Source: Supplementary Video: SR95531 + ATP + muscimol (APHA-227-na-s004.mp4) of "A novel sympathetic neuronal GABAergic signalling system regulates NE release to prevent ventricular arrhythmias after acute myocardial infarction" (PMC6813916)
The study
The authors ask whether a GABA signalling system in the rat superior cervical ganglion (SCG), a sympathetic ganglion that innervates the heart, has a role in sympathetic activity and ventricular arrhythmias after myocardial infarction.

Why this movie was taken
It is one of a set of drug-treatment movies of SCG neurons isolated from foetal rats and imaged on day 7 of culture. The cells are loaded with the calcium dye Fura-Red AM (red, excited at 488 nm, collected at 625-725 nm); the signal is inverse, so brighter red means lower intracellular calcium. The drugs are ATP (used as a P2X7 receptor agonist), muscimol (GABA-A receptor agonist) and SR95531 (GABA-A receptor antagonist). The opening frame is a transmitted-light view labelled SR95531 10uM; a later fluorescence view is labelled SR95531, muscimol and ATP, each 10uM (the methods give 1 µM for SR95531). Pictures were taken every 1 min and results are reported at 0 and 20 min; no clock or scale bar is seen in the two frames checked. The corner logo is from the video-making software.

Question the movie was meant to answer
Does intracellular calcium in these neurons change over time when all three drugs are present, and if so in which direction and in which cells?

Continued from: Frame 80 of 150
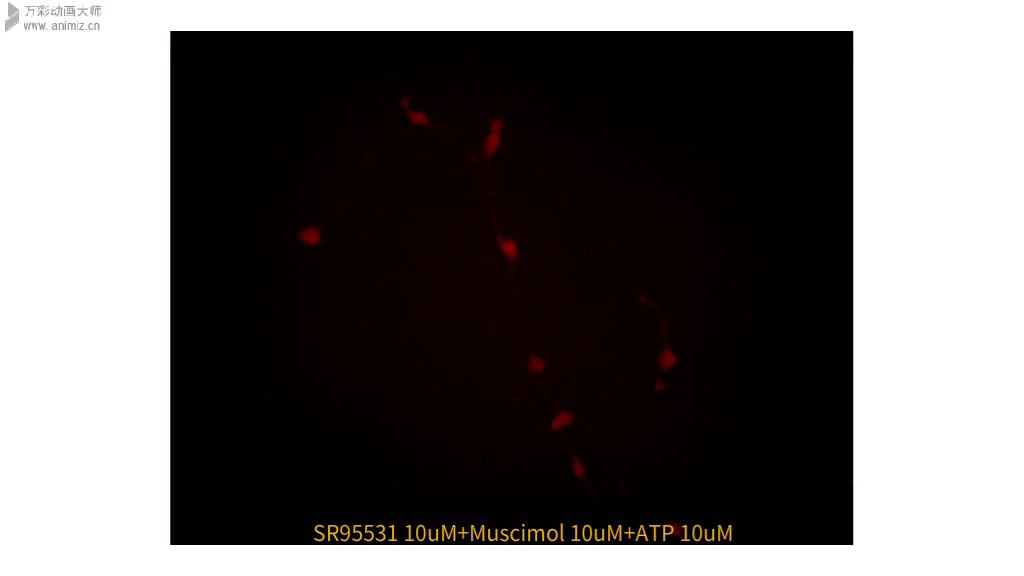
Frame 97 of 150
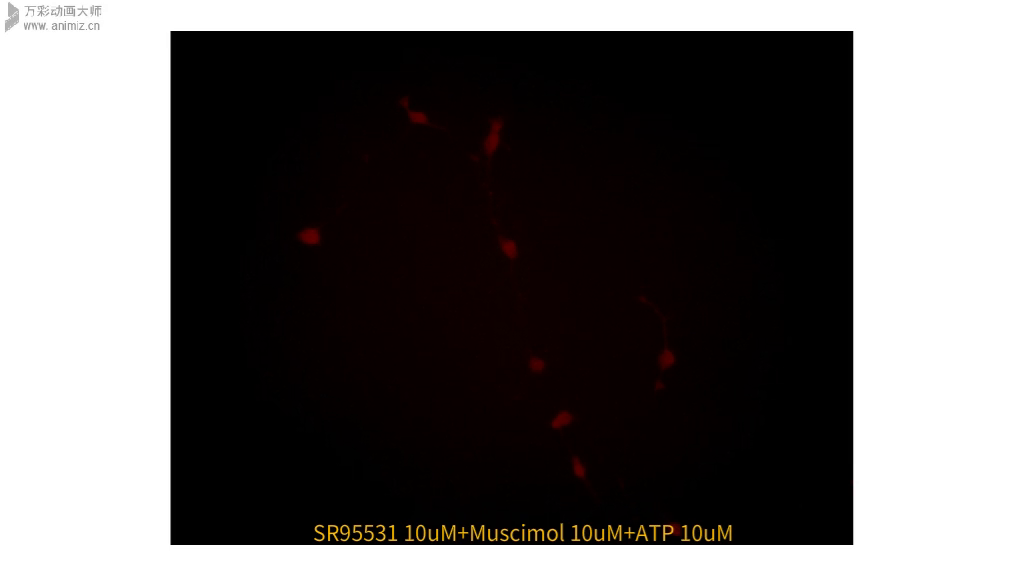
The upper-chain neurons, which had held their Fura-Red best, now lose more than a third of it, the direction of a substantial, delayed calcium rise with all three drugs present. The middle neuron first brightens slightly, then falls by more than two fifths over two or three pictures and does not recover. The neuron above it, along the same process, drops just as far one picture later, and the isolated neuron falls with it after its own brief rise. The small round neuron, the larger lower-chain neuron and the neuron with the curved neurite also dim by a fifth to a third, more gradually, while the lower slender bipolar cell has already stopped falling.

The cells end at similar fractions of their starting signal, about 37-50%, although they reached them at different times. Steady bleaching should not lower neighbouring cells at different moments, so this favours calcium, with slow P2X entry or store release outpacing the pumps while GABA-A receptors are probably blocked. The lag is too long for impulse conduction between the two cells, so separate responses are likelier. The abrupt steps could still be sharpened by video compression, which can hold a cell at an old value before updating it. The cell bodies keep their outlines and visible dye, so there is no sign of membrane failure.

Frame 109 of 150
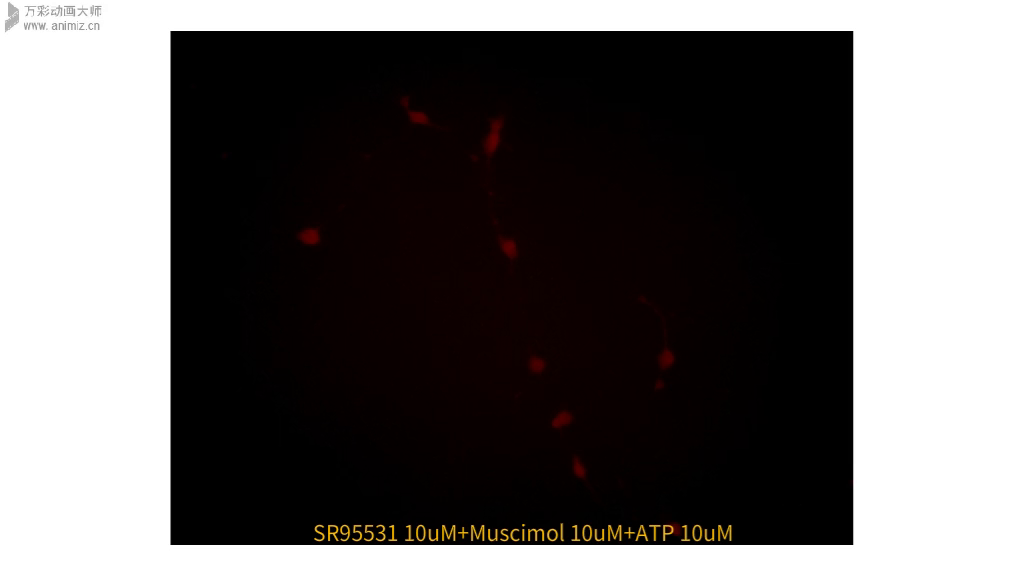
The neurons settle at a nearly constant calcium level with all three drugs present. Fura-Red barely changes in the isolated neuron, the lower chain or the neuron with the curved neurite, and the upper-chain neurons neither recover the signal they had just lost nor lose clearly more. All hold at about 40-50% of their starting signal.

If the loss was a calcium rise, entry and extrusion have probably come back into balance well above rest, or the dye has bound so much calcium that it can report little more. Bleaching at a constant rate should have carried on downward, so the levelling off is easier to explain by calcium, although weak autofluorescence could also set a floor. P2X7 current often grows during sustained or repeated strong activation (PMC10341454). No growing response is seen here, which gives no support to strong P2X7 drive, as expected at 10 µM ATP, but a dye near saturation could hide one.

The cell bodies keep visible dye and their outlines, arguing against lethal calcium overload or large-pore formation.

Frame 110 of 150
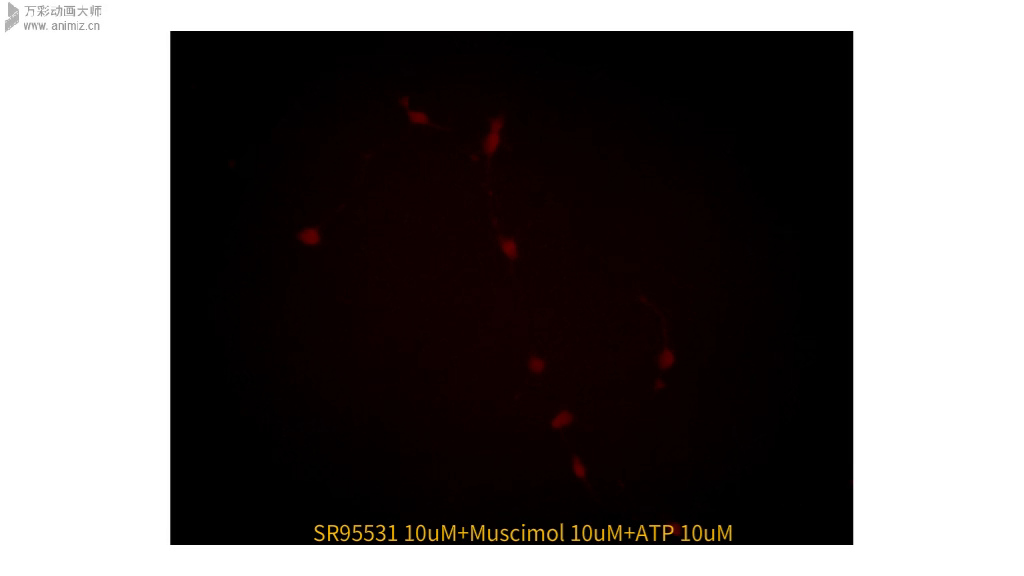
The neurons hold the calcium level they had already reached, with no new response to the three drugs. Fura-Red stays about the same in the cell bodies of both parts of the chain, the isolated neuron and the neuron with the curved neurite, so calcium entry and removal still appear matched.

Fine processes become slightly easier to follow, including the start of the isolated neuron's neurite and the one below the middle neuron. This supports the earlier view that they had not retracted. A fall in neurite calcium would also brighten them, but the cell-free medium brightens at the same moment, so a refresh of the compressed video or a change of exposure is the likelier cause. Such a refresh can shift faint signals in one step, so the exact timing of the staggered falls in the upper chain is uncertain. It cannot account for the loss itself, because the medium is no dimmer than before ATP while the cell bodies hold less than half of their starting signal.

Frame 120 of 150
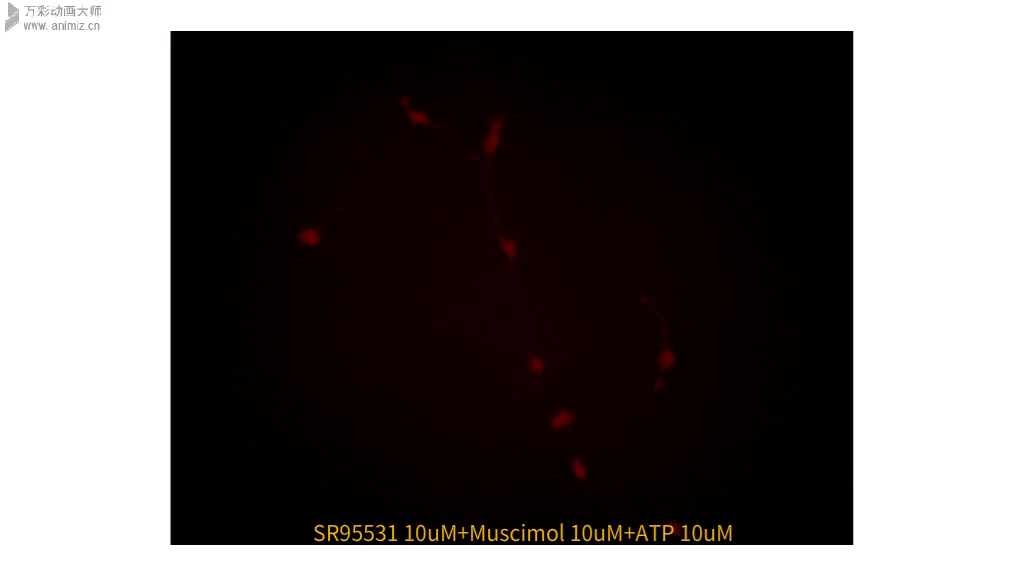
The neurons keep their calcium steady with all three drugs present. Fura-Red in the cell bodies of both parts of the chain, the isolated neuron and the neuron with the curved neurite varies little more than it does between neighbouring pictures, so no late rise or recovery can be claimed.

The lack of recovery says something about the earlier loss of signal. If a P2X-driven rise had caused it, receptor desensitisation or loss of ATP should let pumps and exchangers restore calcium and brighten the dye. A plateau therefore needs either continued entry, as slowly desensitising P2X2 receptors could give, or a lasting loss of dye. Ten or so sparse cells would probably degrade bath ATP slowly, so continued entry is plausible, and I would put little weight on ectonucleotidases.

The cell bodies still retain visible dye and shape, so prolonged exposure has not produced obvious large-pore formation or calcium-driven injury.

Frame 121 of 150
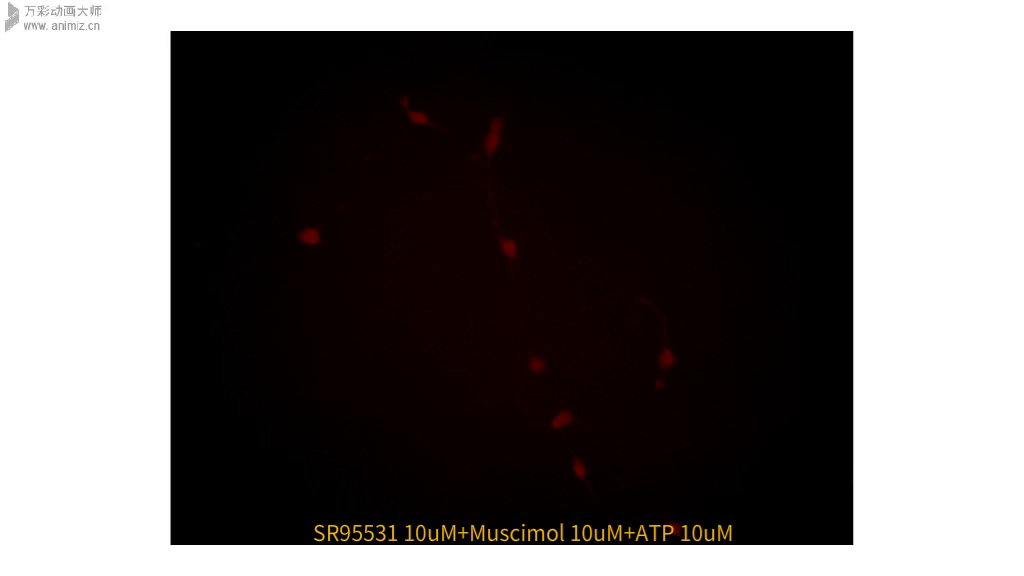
The neurons show no new calcium response over this short step with all three drugs present. Fura-Red stays about equally strong in the cell bodies of both parts of the chain, the isolated neuron and the neuron with the curved neurite, so the plateau continues.

Only the finest processes differ, and not in one direction: the start of the isolated neuron's neurite becomes harder to follow, while the short process below the middle neuron is slightly clearer. Thin neurites have much membrane for their volume, so calcium entering through P2X channels could raise their level before it reached the cell body. ATP in the bath would probably dim many of them together, although uneven receptor placement could make them differ. Opposite changes this faint, beside steady cell bodies, fit a refresh of the compressed video better than local calcium signals or retraction.

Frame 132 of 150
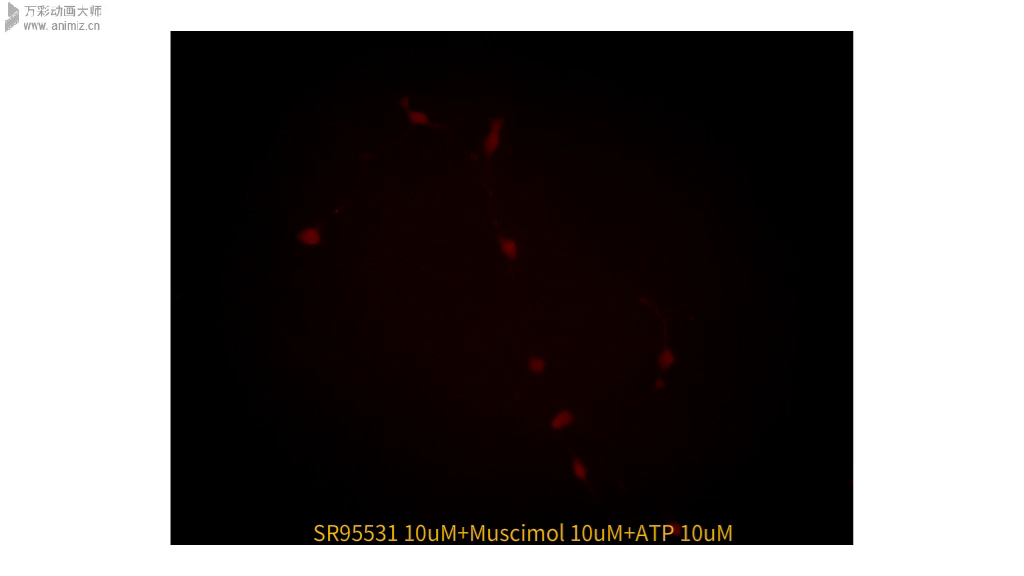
The neurons keep their calcium steady with all three drugs present. Fura-Red stays about equally strong in the cell bodies of both parts of the chain, the isolated neuron and the neuron with the curved neurite, so the plateau shows neither a late rise nor recovery.

At the very end, a small bright point appears on or beside the isolated neuron's neurite. The neurite's own faint swelling, visible since the first fluorescence view, lies just beyond it and does not brighten. The point is therefore probably a particle that has settled there, as other specks have drifted past this neuron, and not falling calcium in a varicosity. The other neurites barely change.

The persistence of the swelling is still useful. The proximal part of this neurite keeps dye during ATP exposure, which the transmitted-light views, all taken before any ATP fluorescence, could not show. Any calcium load has therefore not visibly broken it up or made it retract, though the thinnest processes are now too dim to judge.

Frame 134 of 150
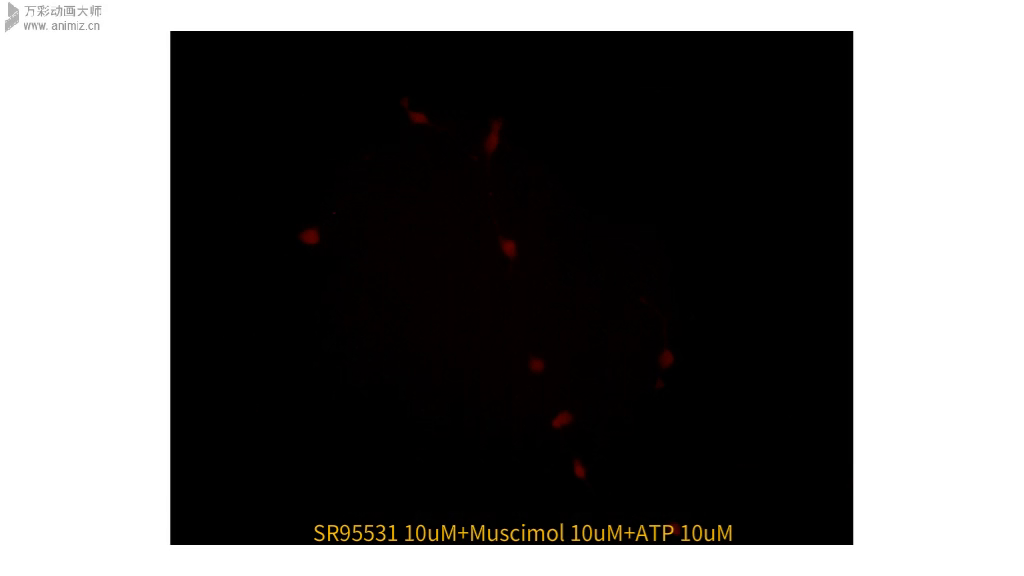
The neurons hold the same calcium plateau with all three drugs present. The whole picture darkens, but once the loss of haze is allowed for, Fura-Red stays about equally strong in the cell bodies of both parts of the chain, the isolated neuron and the neuron with the curved neurite, so none shows a late calcium entry or recovery.

The process between the two upper-chain neurons and the curved neurite both fade, which is the direction of a calcium rise. However, the cell-free medium darkens at the same moment, and medium has no pumps or P2X receptors to respond, so a change of background level, exposure or video compression is the likelier cause. The bright point beside the isolated neuron's neurite remains, slightly closer to the cell body, as a loose particle might, while the neurite's own faint swelling is lost in the darker view. This fading is therefore not evidence of retraction.

Because the haze can shift this much while the cells do not, my earlier use of its rise and fall to judge dye escape should be dropped. Retained somatic dye remains the better evidence against large-pore opening.

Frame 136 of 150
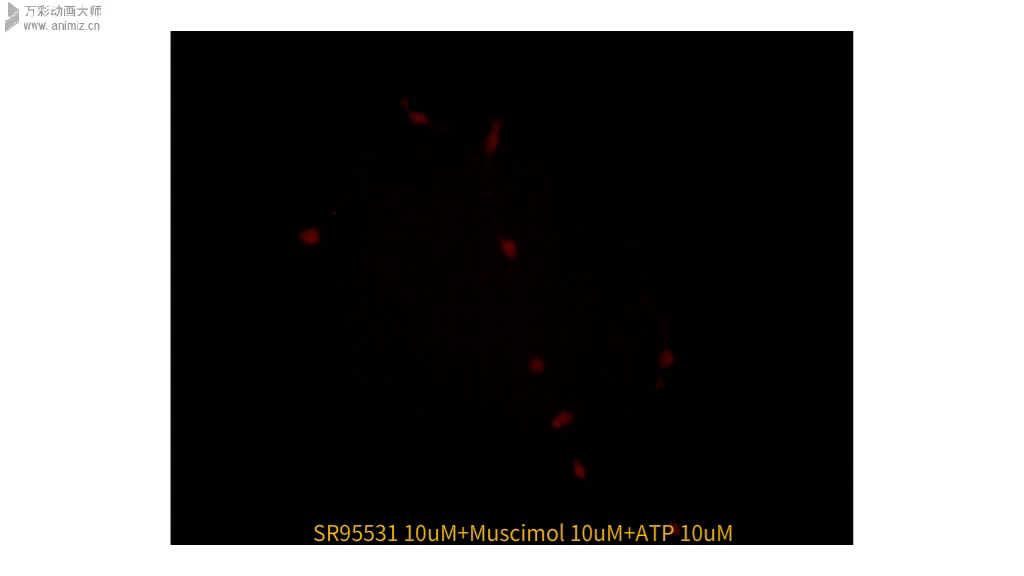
The neurons show no new calcium response, because this is the same picture as the last one held on screen. Fura-Red is unchanged in the cell bodies of both parts of the chain, the isolated neuron and the neuron with the curved neurite, and the faint differences in thin processes and cell-free medium have no cellular cause.

This therefore adds no evidence that calcium entry and removal are balanced. The ATP section holds roughly 30 pictures, each shown for two or three video frames, so at one per minute it would last about half an hour. The plateau rests on the longer comparisons, which span about a dozen pictures without recovery. Measured against the end of the muscimol step, the cell bodies have lost about half of their Fura-Red. That is the direction and persistence of a strong, sustained calcium rise, although one wavelength cannot prove it.

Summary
Cultured sympathetic neurons keep calcium low with pumps, exchangers and stores. ATP can raise it through P2X or P2Y receptors. Muscimol can depolarise chloride-rich neurons through GABA-A receptors, which SR95531 blocks. Fura-Red dims as calcium rises.

The movie has no clock, so I give frame numbers; each picture is held for two or three frames. With SR95531 alone (frames 8–21) cell bodies kept about 93% of their starting Fura-Red. With muscimol added (28–49) they began near 100% and drifted to about 89%, in every cell. With ATP added (from 55) the fall became faster: about 64% by 79 and 44% by 97, in both parts of the chain, the isolated neuron and the slender bipolar cells. From 97 to 136 it was flat. The darker look at 134–136 is a loss of background haze, not a further fall in the cells. Cell bodies kept their positions and broad shapes. The transmitted-light views at the start, after SR95531 and after muscimol are three separate pictures and show intact cells; the one labelled with ATP is the muscimol view held over, so structure after ATP cannot be judged from it.

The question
Mostly yes. Fura-Red falls by about half between the end of the muscimol step and the plateau with all three drugs present, the direction of rising intracellular calcium, in all nine bodies measured. Frames 49, 61, 79, 97 and 132 show it best. The loss speeds up with ATP, reaches cells at different times and then stops, while the haze between cells stays roughly level. Constant-rate bleaching or a fading lamp would not do this, so an ATP-linked rise that SR95531 does not abolish is the likeliest reading. One wavelength still cannot exclude dye loss, and some drift preceded ATP. In the companion movie of muscimol and ATP without SR95531, the loss was only about a fifth for most of the run and roughly a third at the end. This fits muscimol restraining the ATP response and SR95531 removing that restraint, but it is one denser field under different conditions, so the comparison is only suggestive. That movie also shows little change with muscimol alone, so the quiet muscimol step here does not prove blockade.

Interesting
1. The slender bipolar cells dim alongside the round neurons, and the lower one is the first cell to halve. They may be neurons, or glia that also respond to ATP. Confidence in the dimming is high, in its cause moderate to low. Neuronal and glial staining after imaging, with a vehicle control, would test this.

2. Cells fall at different times but end close together, at about 37–50% of their start. The lower bipolar cell stops falling by about 65 and the small round neuron by about 90, while the two upper-chain neurons hold until 91–97 and then drop sharply. Receptor number or calcium clearance may differ between cells. Confidence in the order is moderate, in the exact timing low because compression sharpens steps. Raw single-cell traces with ratiometric dye, then P2X2 and P2X7 staining, would help.

3. The plateau could be a maintained calcium level, a dye near saturation or an autofluorescence floor. Cell bodies retain visible dye and outlines throughout, which argues against sudden membrane failure or widespread large-pore opening, though slow dye loss could contribute. Confidence is moderate. Ionomycin with calcium followed by EGTA would show whether the dye still responds, and dye-uptake assays with 10 µM and millimolar ATP, with and without a P2X7 blocker, would test for pores.

